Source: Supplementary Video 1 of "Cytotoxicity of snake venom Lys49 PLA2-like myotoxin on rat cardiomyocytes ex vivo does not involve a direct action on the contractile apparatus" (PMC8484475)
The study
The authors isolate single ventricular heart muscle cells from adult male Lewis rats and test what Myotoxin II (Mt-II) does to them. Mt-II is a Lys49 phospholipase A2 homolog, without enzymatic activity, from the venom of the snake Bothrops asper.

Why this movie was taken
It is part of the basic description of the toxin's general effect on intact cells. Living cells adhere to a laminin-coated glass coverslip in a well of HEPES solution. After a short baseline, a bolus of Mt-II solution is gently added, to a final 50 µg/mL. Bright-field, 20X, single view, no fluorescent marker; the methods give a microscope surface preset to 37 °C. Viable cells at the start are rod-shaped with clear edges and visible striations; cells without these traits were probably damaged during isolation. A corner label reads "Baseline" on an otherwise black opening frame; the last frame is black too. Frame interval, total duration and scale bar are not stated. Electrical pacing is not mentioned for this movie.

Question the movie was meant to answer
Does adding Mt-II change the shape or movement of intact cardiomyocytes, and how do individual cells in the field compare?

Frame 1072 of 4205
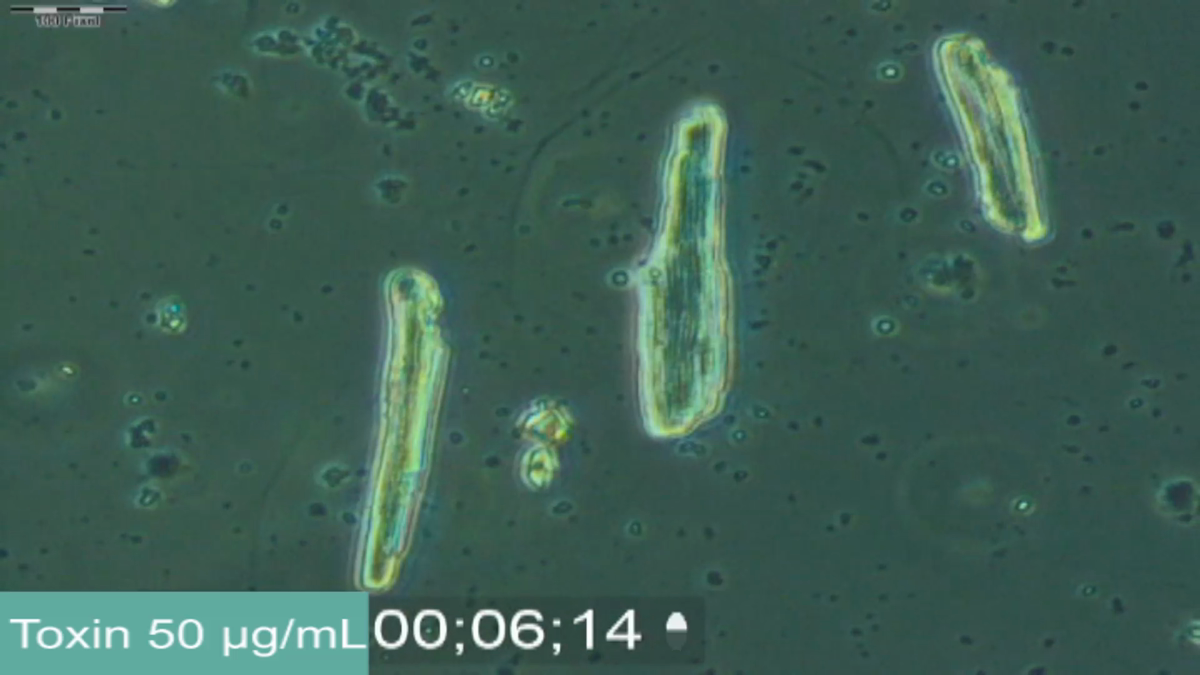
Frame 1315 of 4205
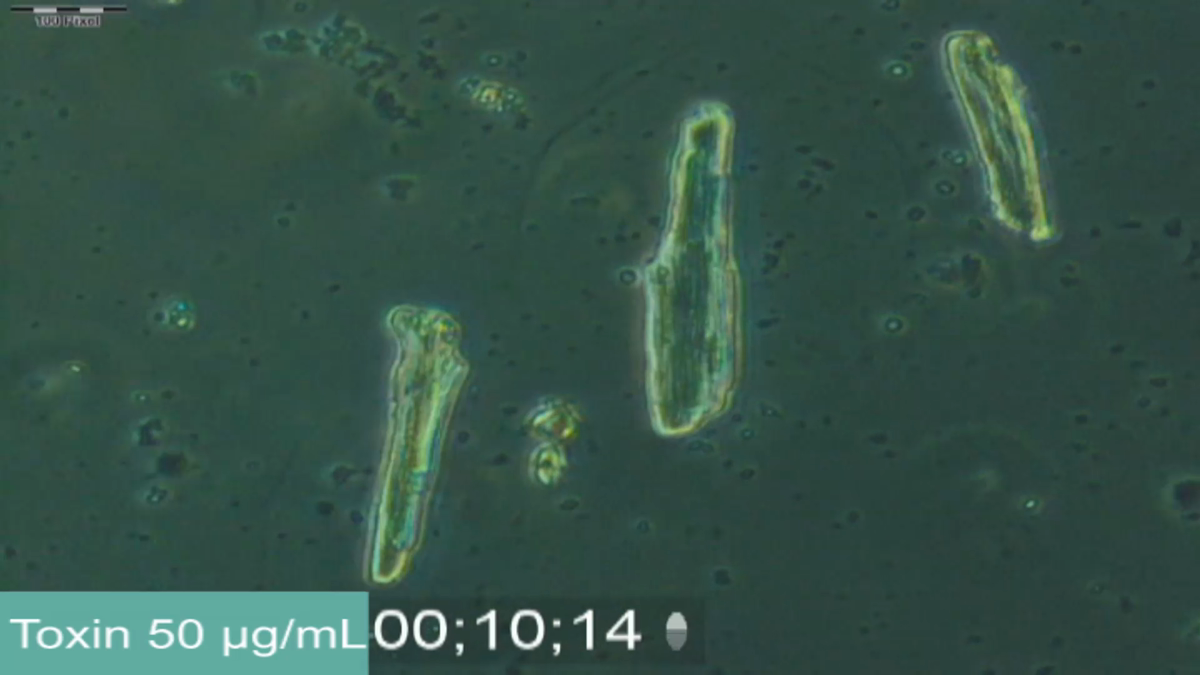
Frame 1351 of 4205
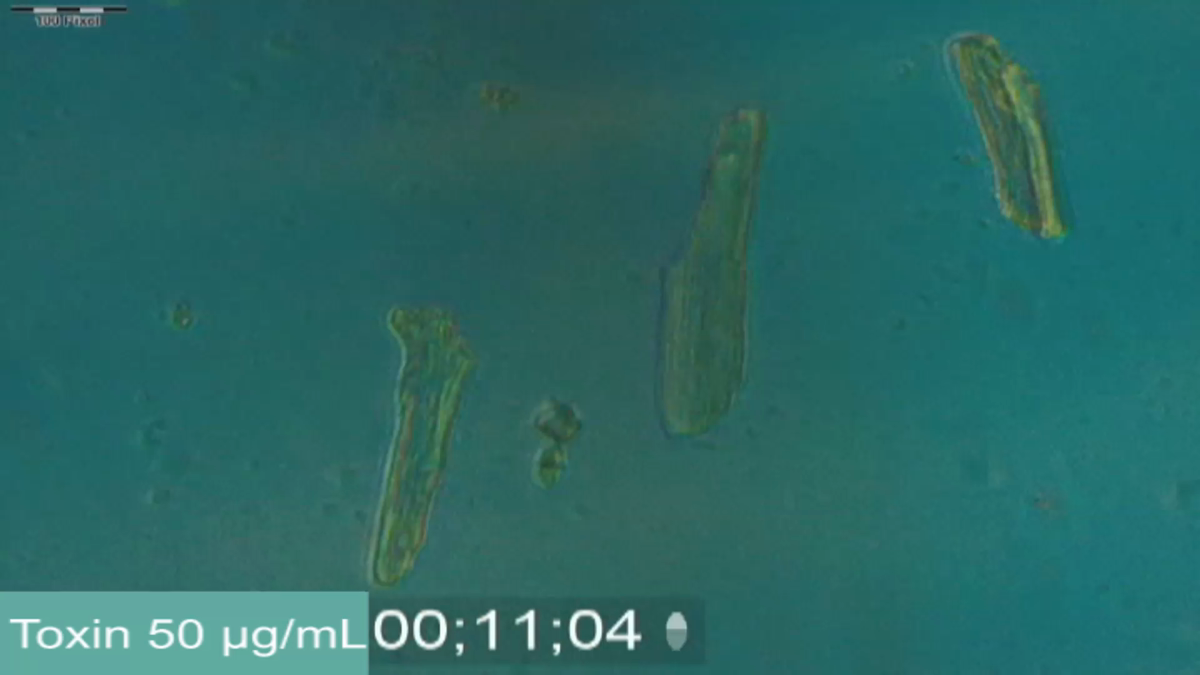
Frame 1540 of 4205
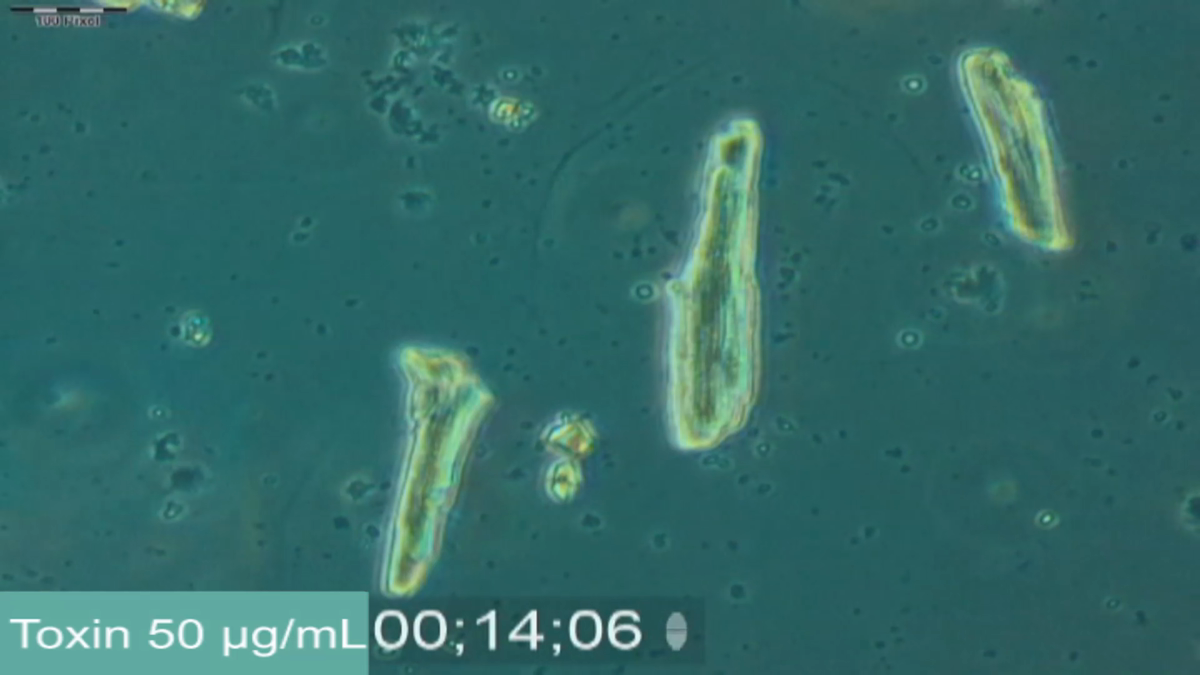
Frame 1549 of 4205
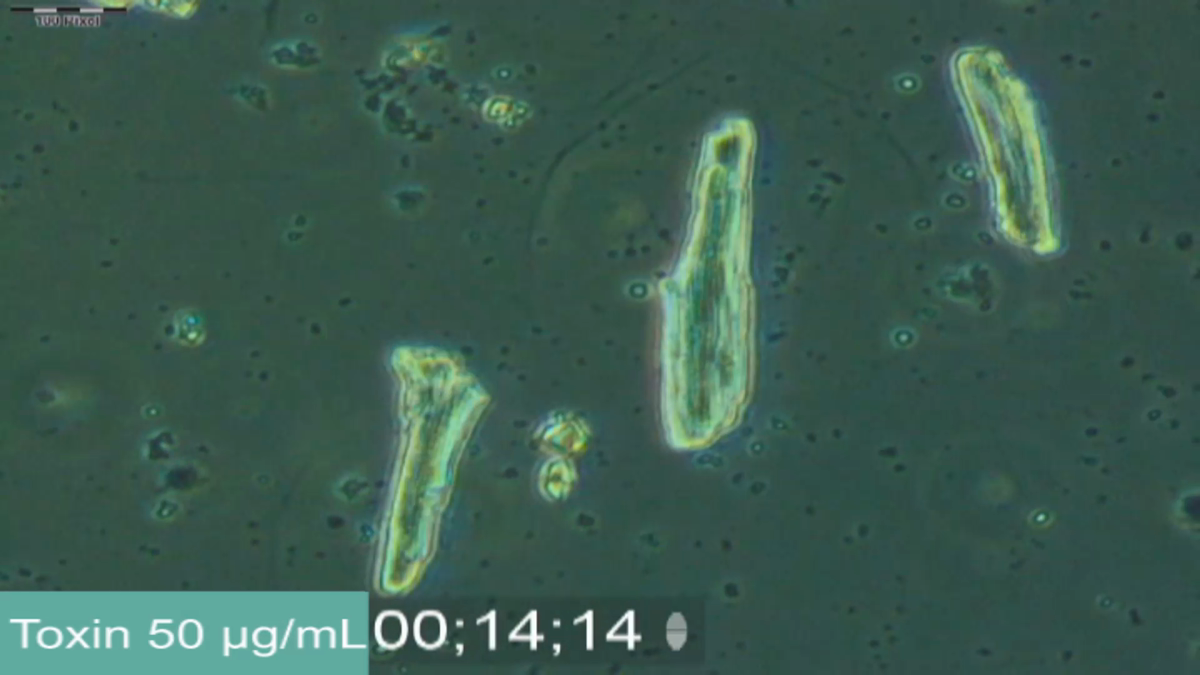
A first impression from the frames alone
Contracture starts beyond a pre-existing step at one cell end and moves along the rod. Seen: the segment beyond the step rounds into a knob, flares and turns granular while the shaft keeps straight edges; the shaft crumples only later. A dark zone lies inside this end as the knob forms and is later lost among folds. The wider rod also has a narrow end with a dark compartment, yet does not collapse. Known: steps and cell ends in isolated myocytes often mark former intercalated discs, where membrane was separated during isolation. Inference: a former disc membrane could be a preferred or weakened site for Mt-II, making a focal calcium source with a spreading hypercontracture front. The wider rod shows that such an end is not sufficient.

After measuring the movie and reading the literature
Venom-treated heart cells crumple from one end first
In 8 of 8 toxin-treated rat heart muscle cells whose collapse could be read, one end crumpled first, but a step in the outline marked the starting end in only 2 of the 3 cells where steps could be seen, and the cause was not tested.

Does Mt-II make a heart muscle cell fail everywhere at once, or from one place? What cannot be tested here is why: there is no calcium, toxin, membrane or disc image at the starting site and no toxin-free time-matched movie. The specific idea, that a step marks the starting site, partly came out against: 2 of 3 scorable cells start at a stepped end, but 3 of 5 stepped ends did not start.

What is seen is the order of collapse. In the narrower rod, stabilised on debris, the piece above the upper step shortened from 88 to 54 pixels between frames 609 and 1249, while the next stretch lost about 9% and the lower shaft nothing. The next stretch then fell to 57 pixels by frame 1873. A view shift and flashes occur, but cannot shorten one part of a rod and spare another. Against a simple one-way front, the lower shaft also shortens slowly from about frame 1300-1400 and the bottom tip creeps up. Tracking is less certain after frame 2041, and no front speed could be measured.

By eye, the single Video 4 cell and 6 of 6 readable Video 3 cells also begin at an end: 8 of 8 readable collapses in all, none mid-cell. At least three more Video 3 cells or clusters were unreadable, as was Video 2, and scoring was not blinded. Under the myosin inhibitor 0 of 2 cells collapse, though one shortens and blebs at a narrow end.

The step is the weak part. The main rod's second step stays quiet, the stepped wide rod holds its shape to frame 2633, and the Video 4 cell starts opposite its prong. The dark zone is also present at quiet ends.

The best reading, at about 65%, is local membrane failure at one end with calcium entry and spreading contracture. That mechanism is inferred from the paper's whole-cell calcium rise and membrane dyes. Uneven attachment remains a rival.

The source paper reports hypercontraction and unsynchronised neighbours; in the passages read it does not say where a cell begins to collapse, although Fig. 6b, from Video 4, shows it. Figs 1, 3, 4 and 5 were not opened. The nearest paper, on the same toxin in cultured myotubes, reports origin at a particular point followed by retraction along the long axis. What remains new is the adult heart cell and the end location. Disc preference is untested; I put it at 12%.

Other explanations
Probabilities are for the cause of the end-first sequence; together with the two above they sum to about 100%.
1. Former disc membrane at a step (first reader's idea), about 12%. For: the main rod and one Video 3 pronged cell start at a stepped end (row 1). Against: 3 of 5 stepped ends scored did not start (main rod's lower end, wide rod, Video 4 prong); the Video 4 cell starts at the end opposite its prong.
2. End weakened in isolation or touching neighbour/debris: not separate, but the most likely form of the 65% reading. For: fits stepped and unstepped starts; the Video 4 starting end abuts other material. Against: no damage visible at the main rod's end beforehand.
3. Calcium rises throughout but attachment is uneven, so the looser end retracts first, about 15%. For: bottom end nearly still until about 1300; lower shaft later shortens. Against: by frame 1249 the tip segment had lost 39% and the lower shaft 0%; in Video 4 the first crumpled end stays put while the other end swings. Attachment was not measured.
4. Toxin arriving from one side, about 6%. For: onset follows the bolus and view shift. Against: neighbours respond at different times. Flow direction was not measured.
5. Artefact, about 2%. Against: internal landmarks and repeats.

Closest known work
Nearest: PMC10499977 (opened, passages by keyword). Same toxin Mt-II (and Mt-I) on C2C12 myotubes; reports that hypercontraction originated at a particular point and retracted along the long axis. What is left as new: adult ventricular cells, the starting point at a cell end in 8 of 8 readable cells, and a landmark measurement in one rod.
PMC8484475 (source, opened by keyword): same movies; Fig. 6b shows end-first collapse without comment.
PMC13705572 (opened by keyword): viper PLA2 on rat cardiomyocytes; lag, calcium rise, hypercontracture, variable timing between cells; no start site in the passages read.
PMC10253216 (opened by keyword): cobra cardiotoxins, calcium overload and hypercontracture in rat cardiomyocytes; no start site in the passages read. It cites Ruiz-Meana 1999 on cell-to-cell spread of hypercontracture (not opened).
PMC9665944, PMC7771078: search openings only, not opened.

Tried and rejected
Artefact from view shift and flashes: rejected by internal landmarks. Roughness front: too erratic for a speed. Tip oscillation: alternates near the spacing of kept frames, so twitching, aliasing and jitter cannot be told apart. Dark zone as a precursor: not specific. Video 2 event finder: returned floating debris and text labels, no readable collapse, so it counts neither for nor against. Second debris control: tracker lost it. Video 3: a cell at the black edge and overlapping clusters could not be scored. Step scoring in five of the six Video 3 cells: resolution too low.

